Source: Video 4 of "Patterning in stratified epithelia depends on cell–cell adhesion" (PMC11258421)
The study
The authors culture HaCaT cells, an immortalized human skin keratinocyte line, as confluent sheets in high-calcium medium and examine how the cells arrange themselves in space, and which culture conditions and cell properties affect this.

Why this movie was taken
It is part of tests of how the culture medium affects the cell sheet. Already confluent cultures had their medium replaced with fresh medium either lacking or containing fetal bovine serum (FBS, normally 10%), then were filmed live at 37°C and 5% CO2. Two panels side by side: left, FBS(-); right, FBS(+). Phase contrast, greyscale, no fluorescent marker. The printed clock is hours:minutes, from 00:00 to 38:15 in the last usable frame. No scale bar is seen in the frames supplied; the caption says high magnification, but the related still figure has a 300 µm bar, so the magnification is unsure. The exact culture day at the start of filming is not stated in the text available.

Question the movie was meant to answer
How does the arrangement of cells across the sheet behave over time after medium replenishment, and does it depend on serum?

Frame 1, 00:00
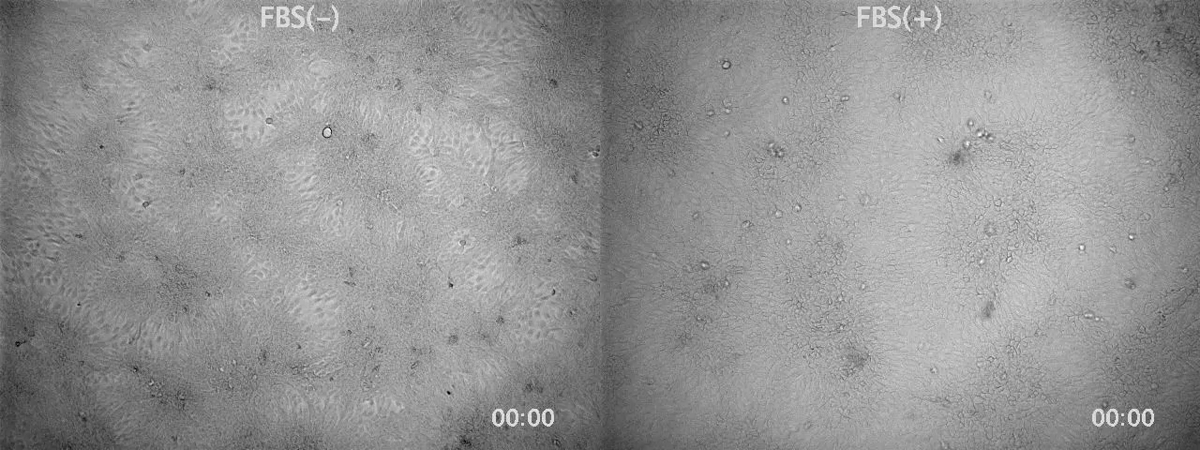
HaCaT keratinocytes form a continuous epithelial sheet in both dishes. In high calcium, keratinocytes are known to join neighbours through E-cadherin junctions and desmosomes coupled to actin and keratin, so a pull or push by one cell is passed to others. Local density then reflects a balance of crawling on the substrate, cell-cell adhesion, contractility, division, stratification and shedding. Serum can shift several of these at once: it carries growth factors and lipids such as LPA that stimulate Rho-driven contractility and motility. Replacing the medium with or without it asks whether such signals control how cells distribute themselves across the sheet.

Both sheets are confluent but already uneven. In FBS(-), islands of broad, individually distinguishable cells lie among finer-grained regions where cells are probably packed more tightly. The FBS(+) sheet is smoother overall, with patches of sharply outlined, crowded-looking cells and a few dark foci that may be thickened or piled up. The round, refractile cells on it could be mitotic, dying or shed; one frame cannot separate these. Because the two sheets differ at the first time point, serum's effect must be judged by how each changes from its own start. Phase contrast reports thickness and edges, so density is inferred here.

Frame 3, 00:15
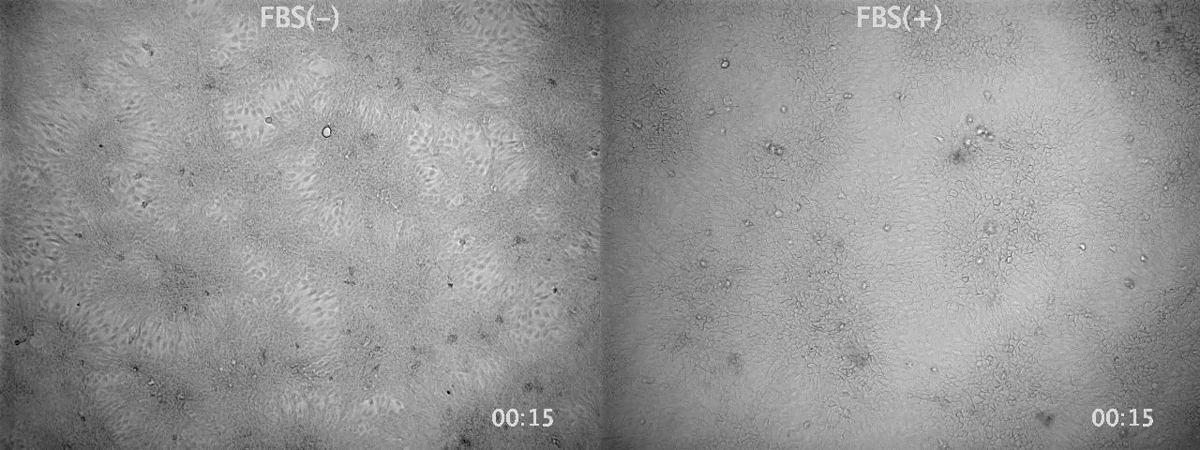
The serum-fed sheet may already be relaxing, though too little for the eye to see a rearrangement. Its crowded patches keep their places and neighbours, yet cells in them sit about 1% farther apart in area than at 00:00, while cells in the smoother zones between are pressed slightly closer. A push outward from crowded sites is what a cohesive epithelium would do if cells there became more motile or less contractile, because joined cells must shift together. Movement this early would fit a fast signalling response to serum rather than growth, but the shift is less than a tenth of a cell width, so I hold it loosely.

The FBS(-) sheet shows no such spreading. Its islands of broad cells and the tightly textured regions between them keep their boundaries, and attached dark bodies stay beside the same neighbours. Fresh medium by itself has therefore not set these cells moving.

In FBS(+), several round cells and at least one dark focus disappear from their places while others appear elsewhere. Such jumps are too abrupt for cells embedded in the sheet, so these are probably loose or shed cells and clumps drifting after the medium change. Not every dark focus is therefore piled-up epithelium, though some remain fixed.

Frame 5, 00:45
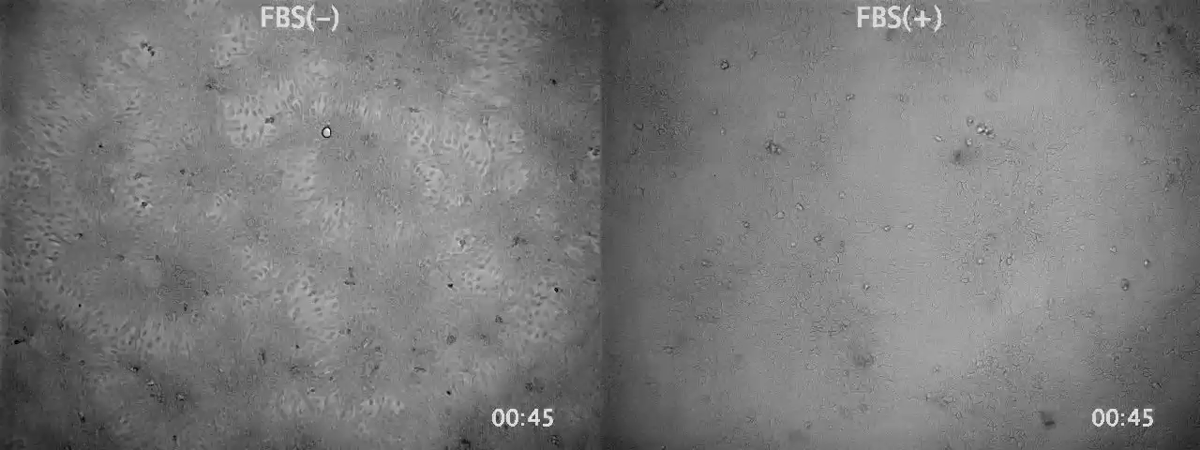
The serum-fed sheet probably continues to loosen its crowded patches. By 45 minutes the cells there cover roughly 1.5% more area than at the start, at the expense of the smoother zones around them. The patches are still recognizable and the shift is a small fraction of a cell width, so this is the beginning of a slow spread rather than a finished reorganization. The outlines also fade across the patches, but this comes with blocky smoothing from video compression and cannot be read as cells flattening or changing their junctions.

In FBS(-), the islands of broad keratinocytes keep their shapes and their borders with the finer-grained regions, and the cells there have neither spread nor contracted measurably. The two sheets are thus beginning to differ in their movement, although they also started in different states.

The dark focus in the FBS(+) sheet and the small cluster of refractile cells beside it hold their positions, which suggests they are anchored to the epithelium, perhaps as a thickened spot with cells being shed or retained on top. Elsewhere round bodies still come and go: one appears near another that stays in place. They sit too far apart to look like daughters of one division; a drifting loose cell settling is more likely, though a cell newly rounding for mitosis is possible.

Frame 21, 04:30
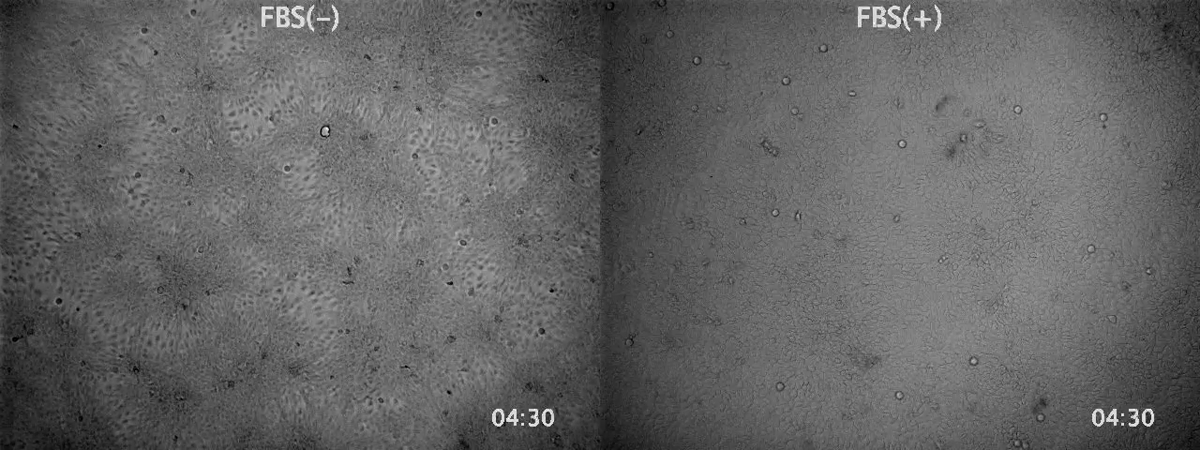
The serum-fed sheet is evening out its density. The crowded patches of 00:00 have faded into a nearly continuous cobblestone of joined cells, with only traces left near the dark focus and below it. Cell movement supports a real change: between about 00:30 and 04:30, cells in the patches moved apart and those in the smoother zones moved together, by a few per cent in area. Keratinocytes are therefore flowing out of crowded sites into sparser ones while staying joined, although part of the lost contrast is still image quality. In other HaCaT sheets, serum given after deprivation sets confluent cells moving collectively through EGF receptor signalling (PMC6131553); a similar response is a fair guess here.

The FBS(-) sheet keeps its density pattern: the islands of broad keratinocytes lie where they did, between the same finer-grained regions, and the cells stay almost still. Renewing the medium without serum is therefore not enough to disperse an uneven sheet.

Around the dark focus in FBS(+), elongated cells still point toward common centres, as cohesive cells do when pulled or packed toward a point. A dark clump beside the focus shifts over hours while the focus moves little, so it is probably loose or tethered material. Bright round cells appear by 03:30 and hold position for an hour; mitotic rounding or settled shed cells both fit, and no division is resolved.

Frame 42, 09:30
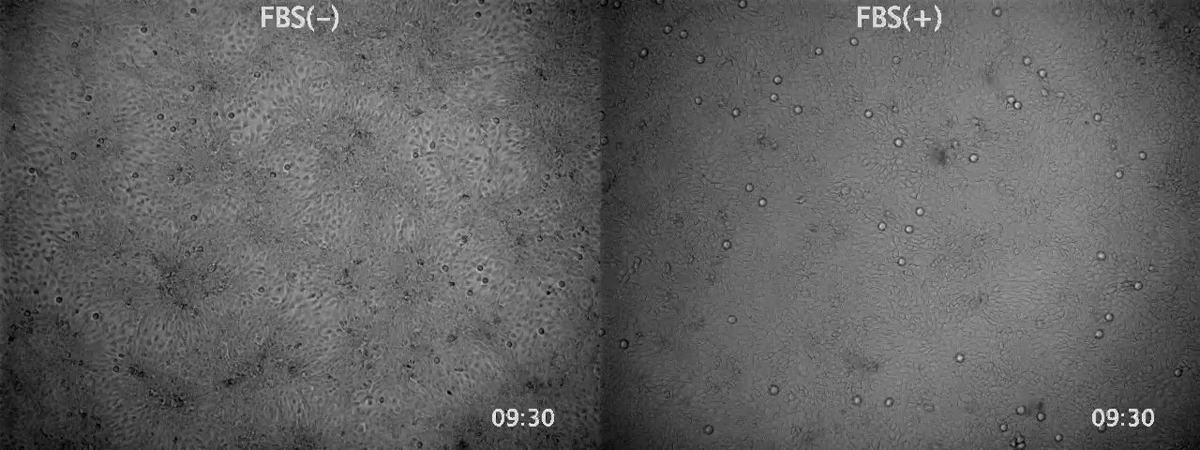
The serum-fed sheet keeps flowing out of its crowded patches, now faster. Over these five hours keratinocytes shift relative to one another by about two-thirds of a cell width on average, and by up to two cell widths in places, so the patches seen at 00:00 are barely distinguishable from the cobblestone around them. Neighbours move together, so the sheet behaves like a slow fluid with intact junctions.

The sheet also gains round, refractile cells, from about a dozen at 04:30 to more than forty. Near the dark focus, several begin as faint rings and brighten without drifting, so they probably round up from the epithelium rather than settle onto it. Many then stay round for three hours or more without resolving into daughters. That is long for a normal mitosis, usually about an hour in cultured epithelial cells, so extruded or dying cells still attached to the sheet now fit better than the mitotic option I left open. Close pairs could still be daughters.

The dark focus drifts by about one cell width with the tissue, and one of its two dark spots fades beside the other. Neighbours remain aligned toward it, consistent with local contraction or piling up.

In FBS(-), the cells hardly move and the islands stay in place, while some dense sites between them look darker and more granular. Round cells increase here too, so rounding is not serum-specific.

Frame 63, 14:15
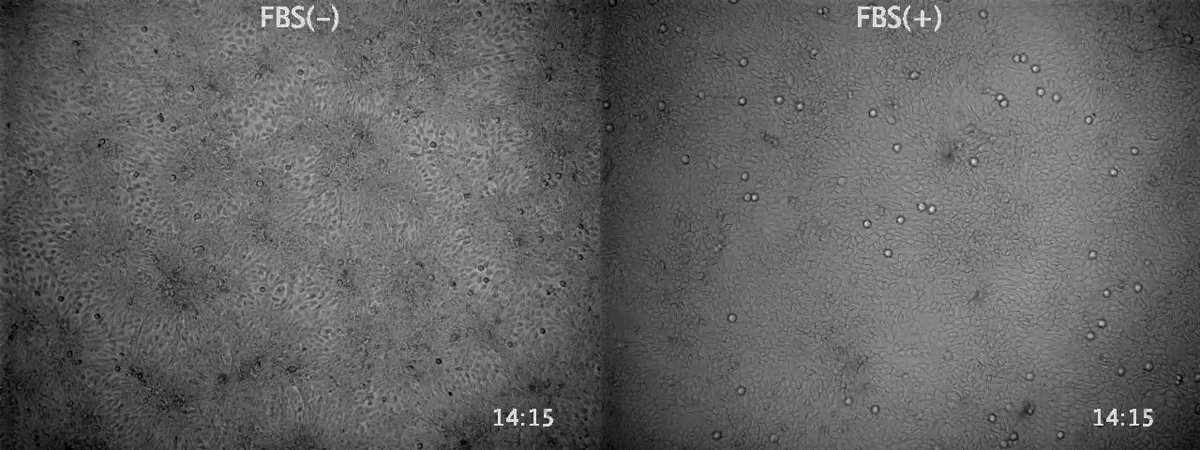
The serum-fed sheet reaches its most even state and is moving as a cohesive tissue at its fastest so far. A uniform cobblestone covers nearly the whole field at 14:15, and the cells shift relative to one another by roughly one cell width in five hours. The direction of flow appears to be turning: cells begin to draw back toward the sites that were crowded at 00:00 rather than away from them, though this reversal is weak. Below the dark focus, round cells lodged on the sheet separate sideways, some away from the focus and one with it, while the focus closes on the round cell beside it. The round cells probably ride on the epithelium, so they report its flow. In other HaCaT sheets, movement after serum stimulation peaks between 8 and 16 hours (PMC6131553), which fits this timing.

Two long-rounded cells gain a close round neighbour, at about 12:30 and by 13:15. In the first case an angular cell beside the older one visibly rounds up while the older one keeps its size, so these are neighbours rounding rather than divisions. Many round cells have now lasted well beyond a normal mitosis.

In FBS(-), broad-cell islands and dense foci persist in place, and the cells move less than a tenth of a cell width. The density pattern is stable without serum.

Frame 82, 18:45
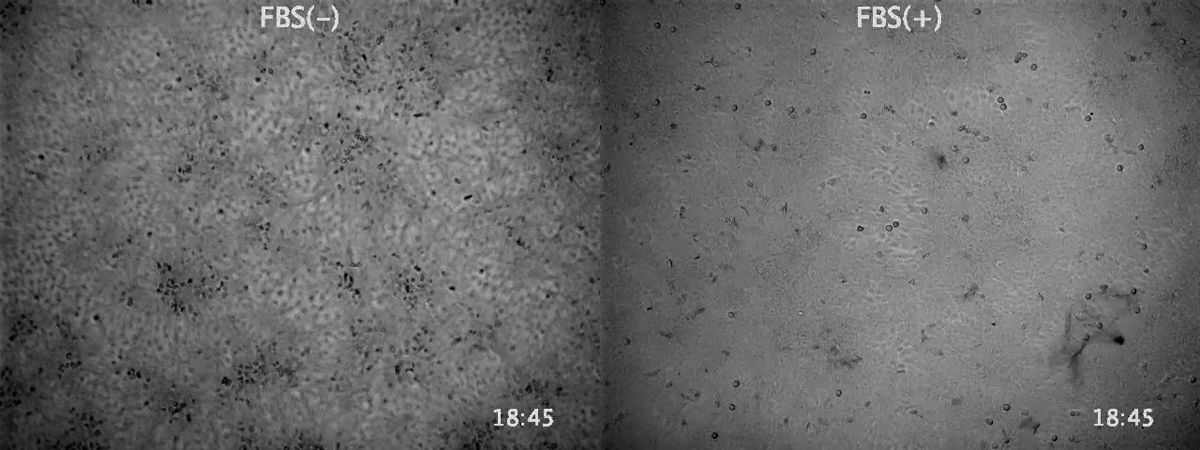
The serum-fed sheet is becoming uneven again. By 15:00 sharply outlined, compact cells reappear in separate patches, one below the dark focus where a crowded patch lay at 00:00, and by 17:15 to 18:45 stretched, broad cells stand out beside it. The tissue still flows by more than half a cell width. Focus drifts strongly at the same time, so the contrast between patches is partly optical, but it now differs between neighbouring areas of one image.

Most FBS(+) round cells darken together, which is focal. Several nevertheless change one by one between about 14:45 and 17:30: they become crescent-shaped or lobed, then shrink or fade while neighbours stay smooth. Fragmentation of dying cells fits most of these. At least one makes an equal close pair at 17:15 that then loses contrast, so a late cleavage is not excluded.

In FBS(-), compact dark bodies become conspicuous and cluster over the same dense foci seen earlier. They are probably shed, dying or upper-layer cells brought into contrast, which suggests that crowded sites are where keratinocytes stack or are extruded. Crowding drives extrusion of cells that later die in other epithelia (PMC4337653), but the shifting focus prevents me from calling this increased death.

From about 15:30 a branched dark body enters from the FBS(+) sheet's lower edge and passes over the epithelium. Round cells near it do not follow its path, so it is probably loose debris or a detached strand.

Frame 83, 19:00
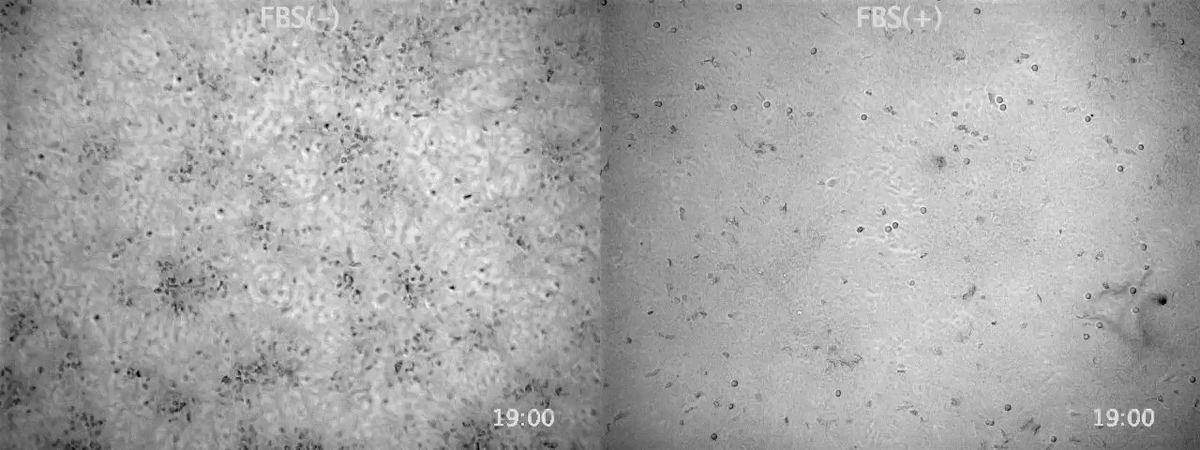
Neither sheet reorganizes in these 15 minutes, but the interval separates the epithelium from what lies over it. In FBS(+), the dark knob of the branched body travels several cell diameters and its strands change orientation, while five round cells beneath or beside it keep their places and spacing. The strand is therefore moving freely above the sheet, probably carried by the medium, which strengthens the debris reading; a fold or tear would have dragged the joined cells along. The round cells, by contrast, are held by the epithelium and are still round, with no division or flattening seen. The fixed dark focus also stays put, consistent with slow tissue flow being undetectable over so short a time.

In FBS(-), compact dark bodies remain clustered over the same dense foci, so these sites appear to retain stacked or shed cells rather than catch passing debris. The brightening of both fields is optical, not cells thinning.

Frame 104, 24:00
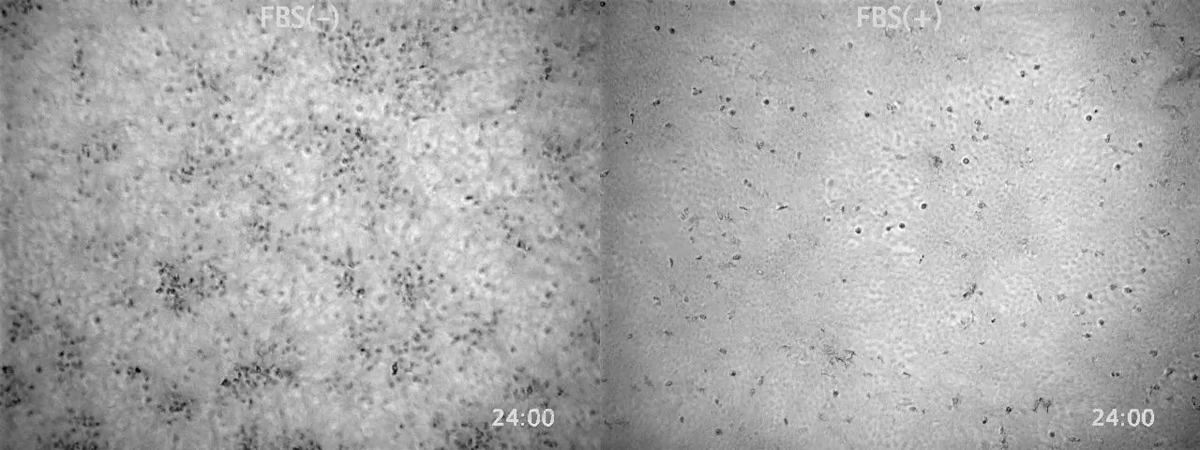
In the serum-fed sheet, individual round cells are probably dying in place. In the region the loose strand has now left, six smooth, ring-like cells turn into compact, dark or lobed bodies one after another, from about 20:00 to 22:15. A ring-like cell beside the dark focus keeps its smooth outline through 24:00, so focal drift alone cannot explain the staggered change. Collapse or blebbing after prolonged rounding fits apoptosis or breakdown of extruded cells better than division, since no paired, flattening daughters appear among these. They are probably still attached to the sheet, which shows no gaps beside them.

The tissue itself has slowed sharply. Cells now shift relative to one another by only a small fraction of a cell width in five hours, about a quarter of the movement earlier. As it slows, the sheet looks uneven again: broad, pale-bordered cells lie in patches beside and below the focus, with finer-textured areas between them. A sheet that loses its fluidity would keep such differences, though I cannot tell whether slowing causes the pattern or follows it.

In FBS(-), dark bodies look rounder and bolder, partly through focus, but occupy the same clusters. The uneven density pattern therefore persists for a full day without serum.

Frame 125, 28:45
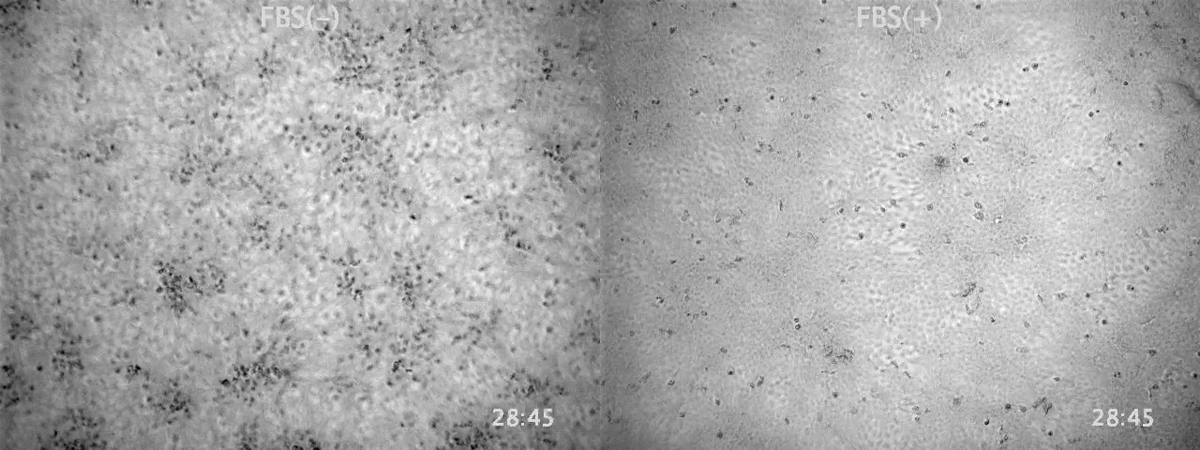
The serum-fed sheet now looks more clearly like a mosaic. Keratinocytes are individually outlined and broad in patches around the dark focus and farther out toward the sheet's margin, while the areas between stay finely textured and are probably the denser ones. The fine-textured areas lie largely where crowded patches lay at 00:00, so the sheet appears to be rebuilding its first pattern rather than a new one. Cells have moved in the matching sense over these hours: the dense areas close in by just under 1% in area while the broad patches open by about as much. Focus probably sharpens the picture, but it would not move cells this way. The focus darkens yet stays put, still consistent with a local thickening.

Cell loss continues asynchronously. The ring-like cell beside the focus keeps its smooth outline until about 27:30, then turns solid and irregular by 28:15, so it stayed round for many hours before collapsing. A body already compact at 24:00 shrinks and fades, and two others become larger and granular, suggesting late breakdown. The sheet shows no gaps around them.

In FBS(-), dense clusters and broad-cell islands keep their places, so serum is not needed to maintain an uneven sheet.

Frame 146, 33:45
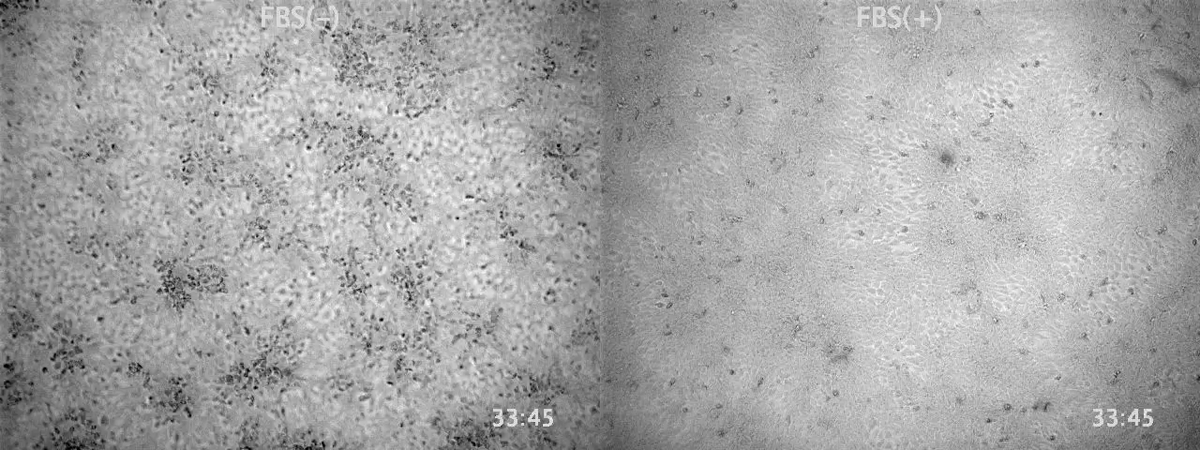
The serum-fed sheet increasingly shows an uneven arrangement like the one serum-free cells have kept throughout: darker, finely textured areas alternate with lighter patches of broad, outlined keratinocytes. Several dark areas around and beyond the focus become more distinct by 33:45, and cells between them align toward them. The dense areas still draw in slightly, by just under 1% in area, so local crowding is probably increasing there, although the tissue is now nearly still. Sharper focus on the epithelium exaggerates the contrast, since the round bodies above it lose theirs together.

The dark focus is not fixed. From about 31:15 to 33:00 it darkens, broadens a little and moves roughly one cell width toward the collapsed cell beside it, while that cell and the other attached bodies nearby hold position. A mound within the epithelium should drag its joined neighbours along, so material lying above the sheet fits better, perhaps over a thickened spot.

One compact dark body fades by 33:45 while its neighbour stays visible, consistent with continued breakdown or loss of individual cells, and no gap opens.

In FBS(-), dense clusters look more granular but keep their places.

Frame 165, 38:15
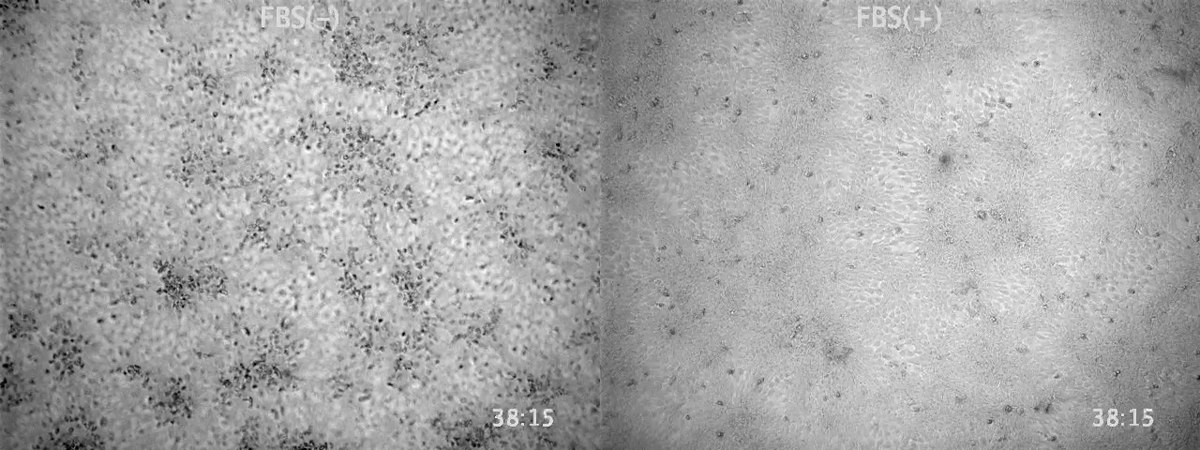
Both keratinocyte sheets hold their uneven arrangement over these last hours rather than evening out. In the serum-fed sheet, patches of broad, outlined cells keep their places between finely textured, probably denser areas, and neither draws in nor spreads measurably any longer, so the mosaic has become a nearly static tissue state. Cells joined by strong junctions probably exchange neighbours too slowly to level density here, although outlines still sharpen and fade with image quality.

The dark focus moves part of the way back, and a haze beside it darkens at 34:15 to 34:45 and then clears. Such reversible shifts, with still cells around it, fit loose or lodged material above the sheet better than a growing mound. Most attached bodies hold position, while a granular one beside a persistent ring-like cell fades, consistent with slow breakdown of a dying cell without a gap opening.

In FBS(-), dark bodies remain over the same dense clusters, so serum is unnecessary for maintaining unevenness over 38 hours. With serum, the sheet spread out its crowded patches and then formed them again largely in the same places. The different starting states mean that this contrast, though clear, comes from sheets that were not alike when the medium was changed.

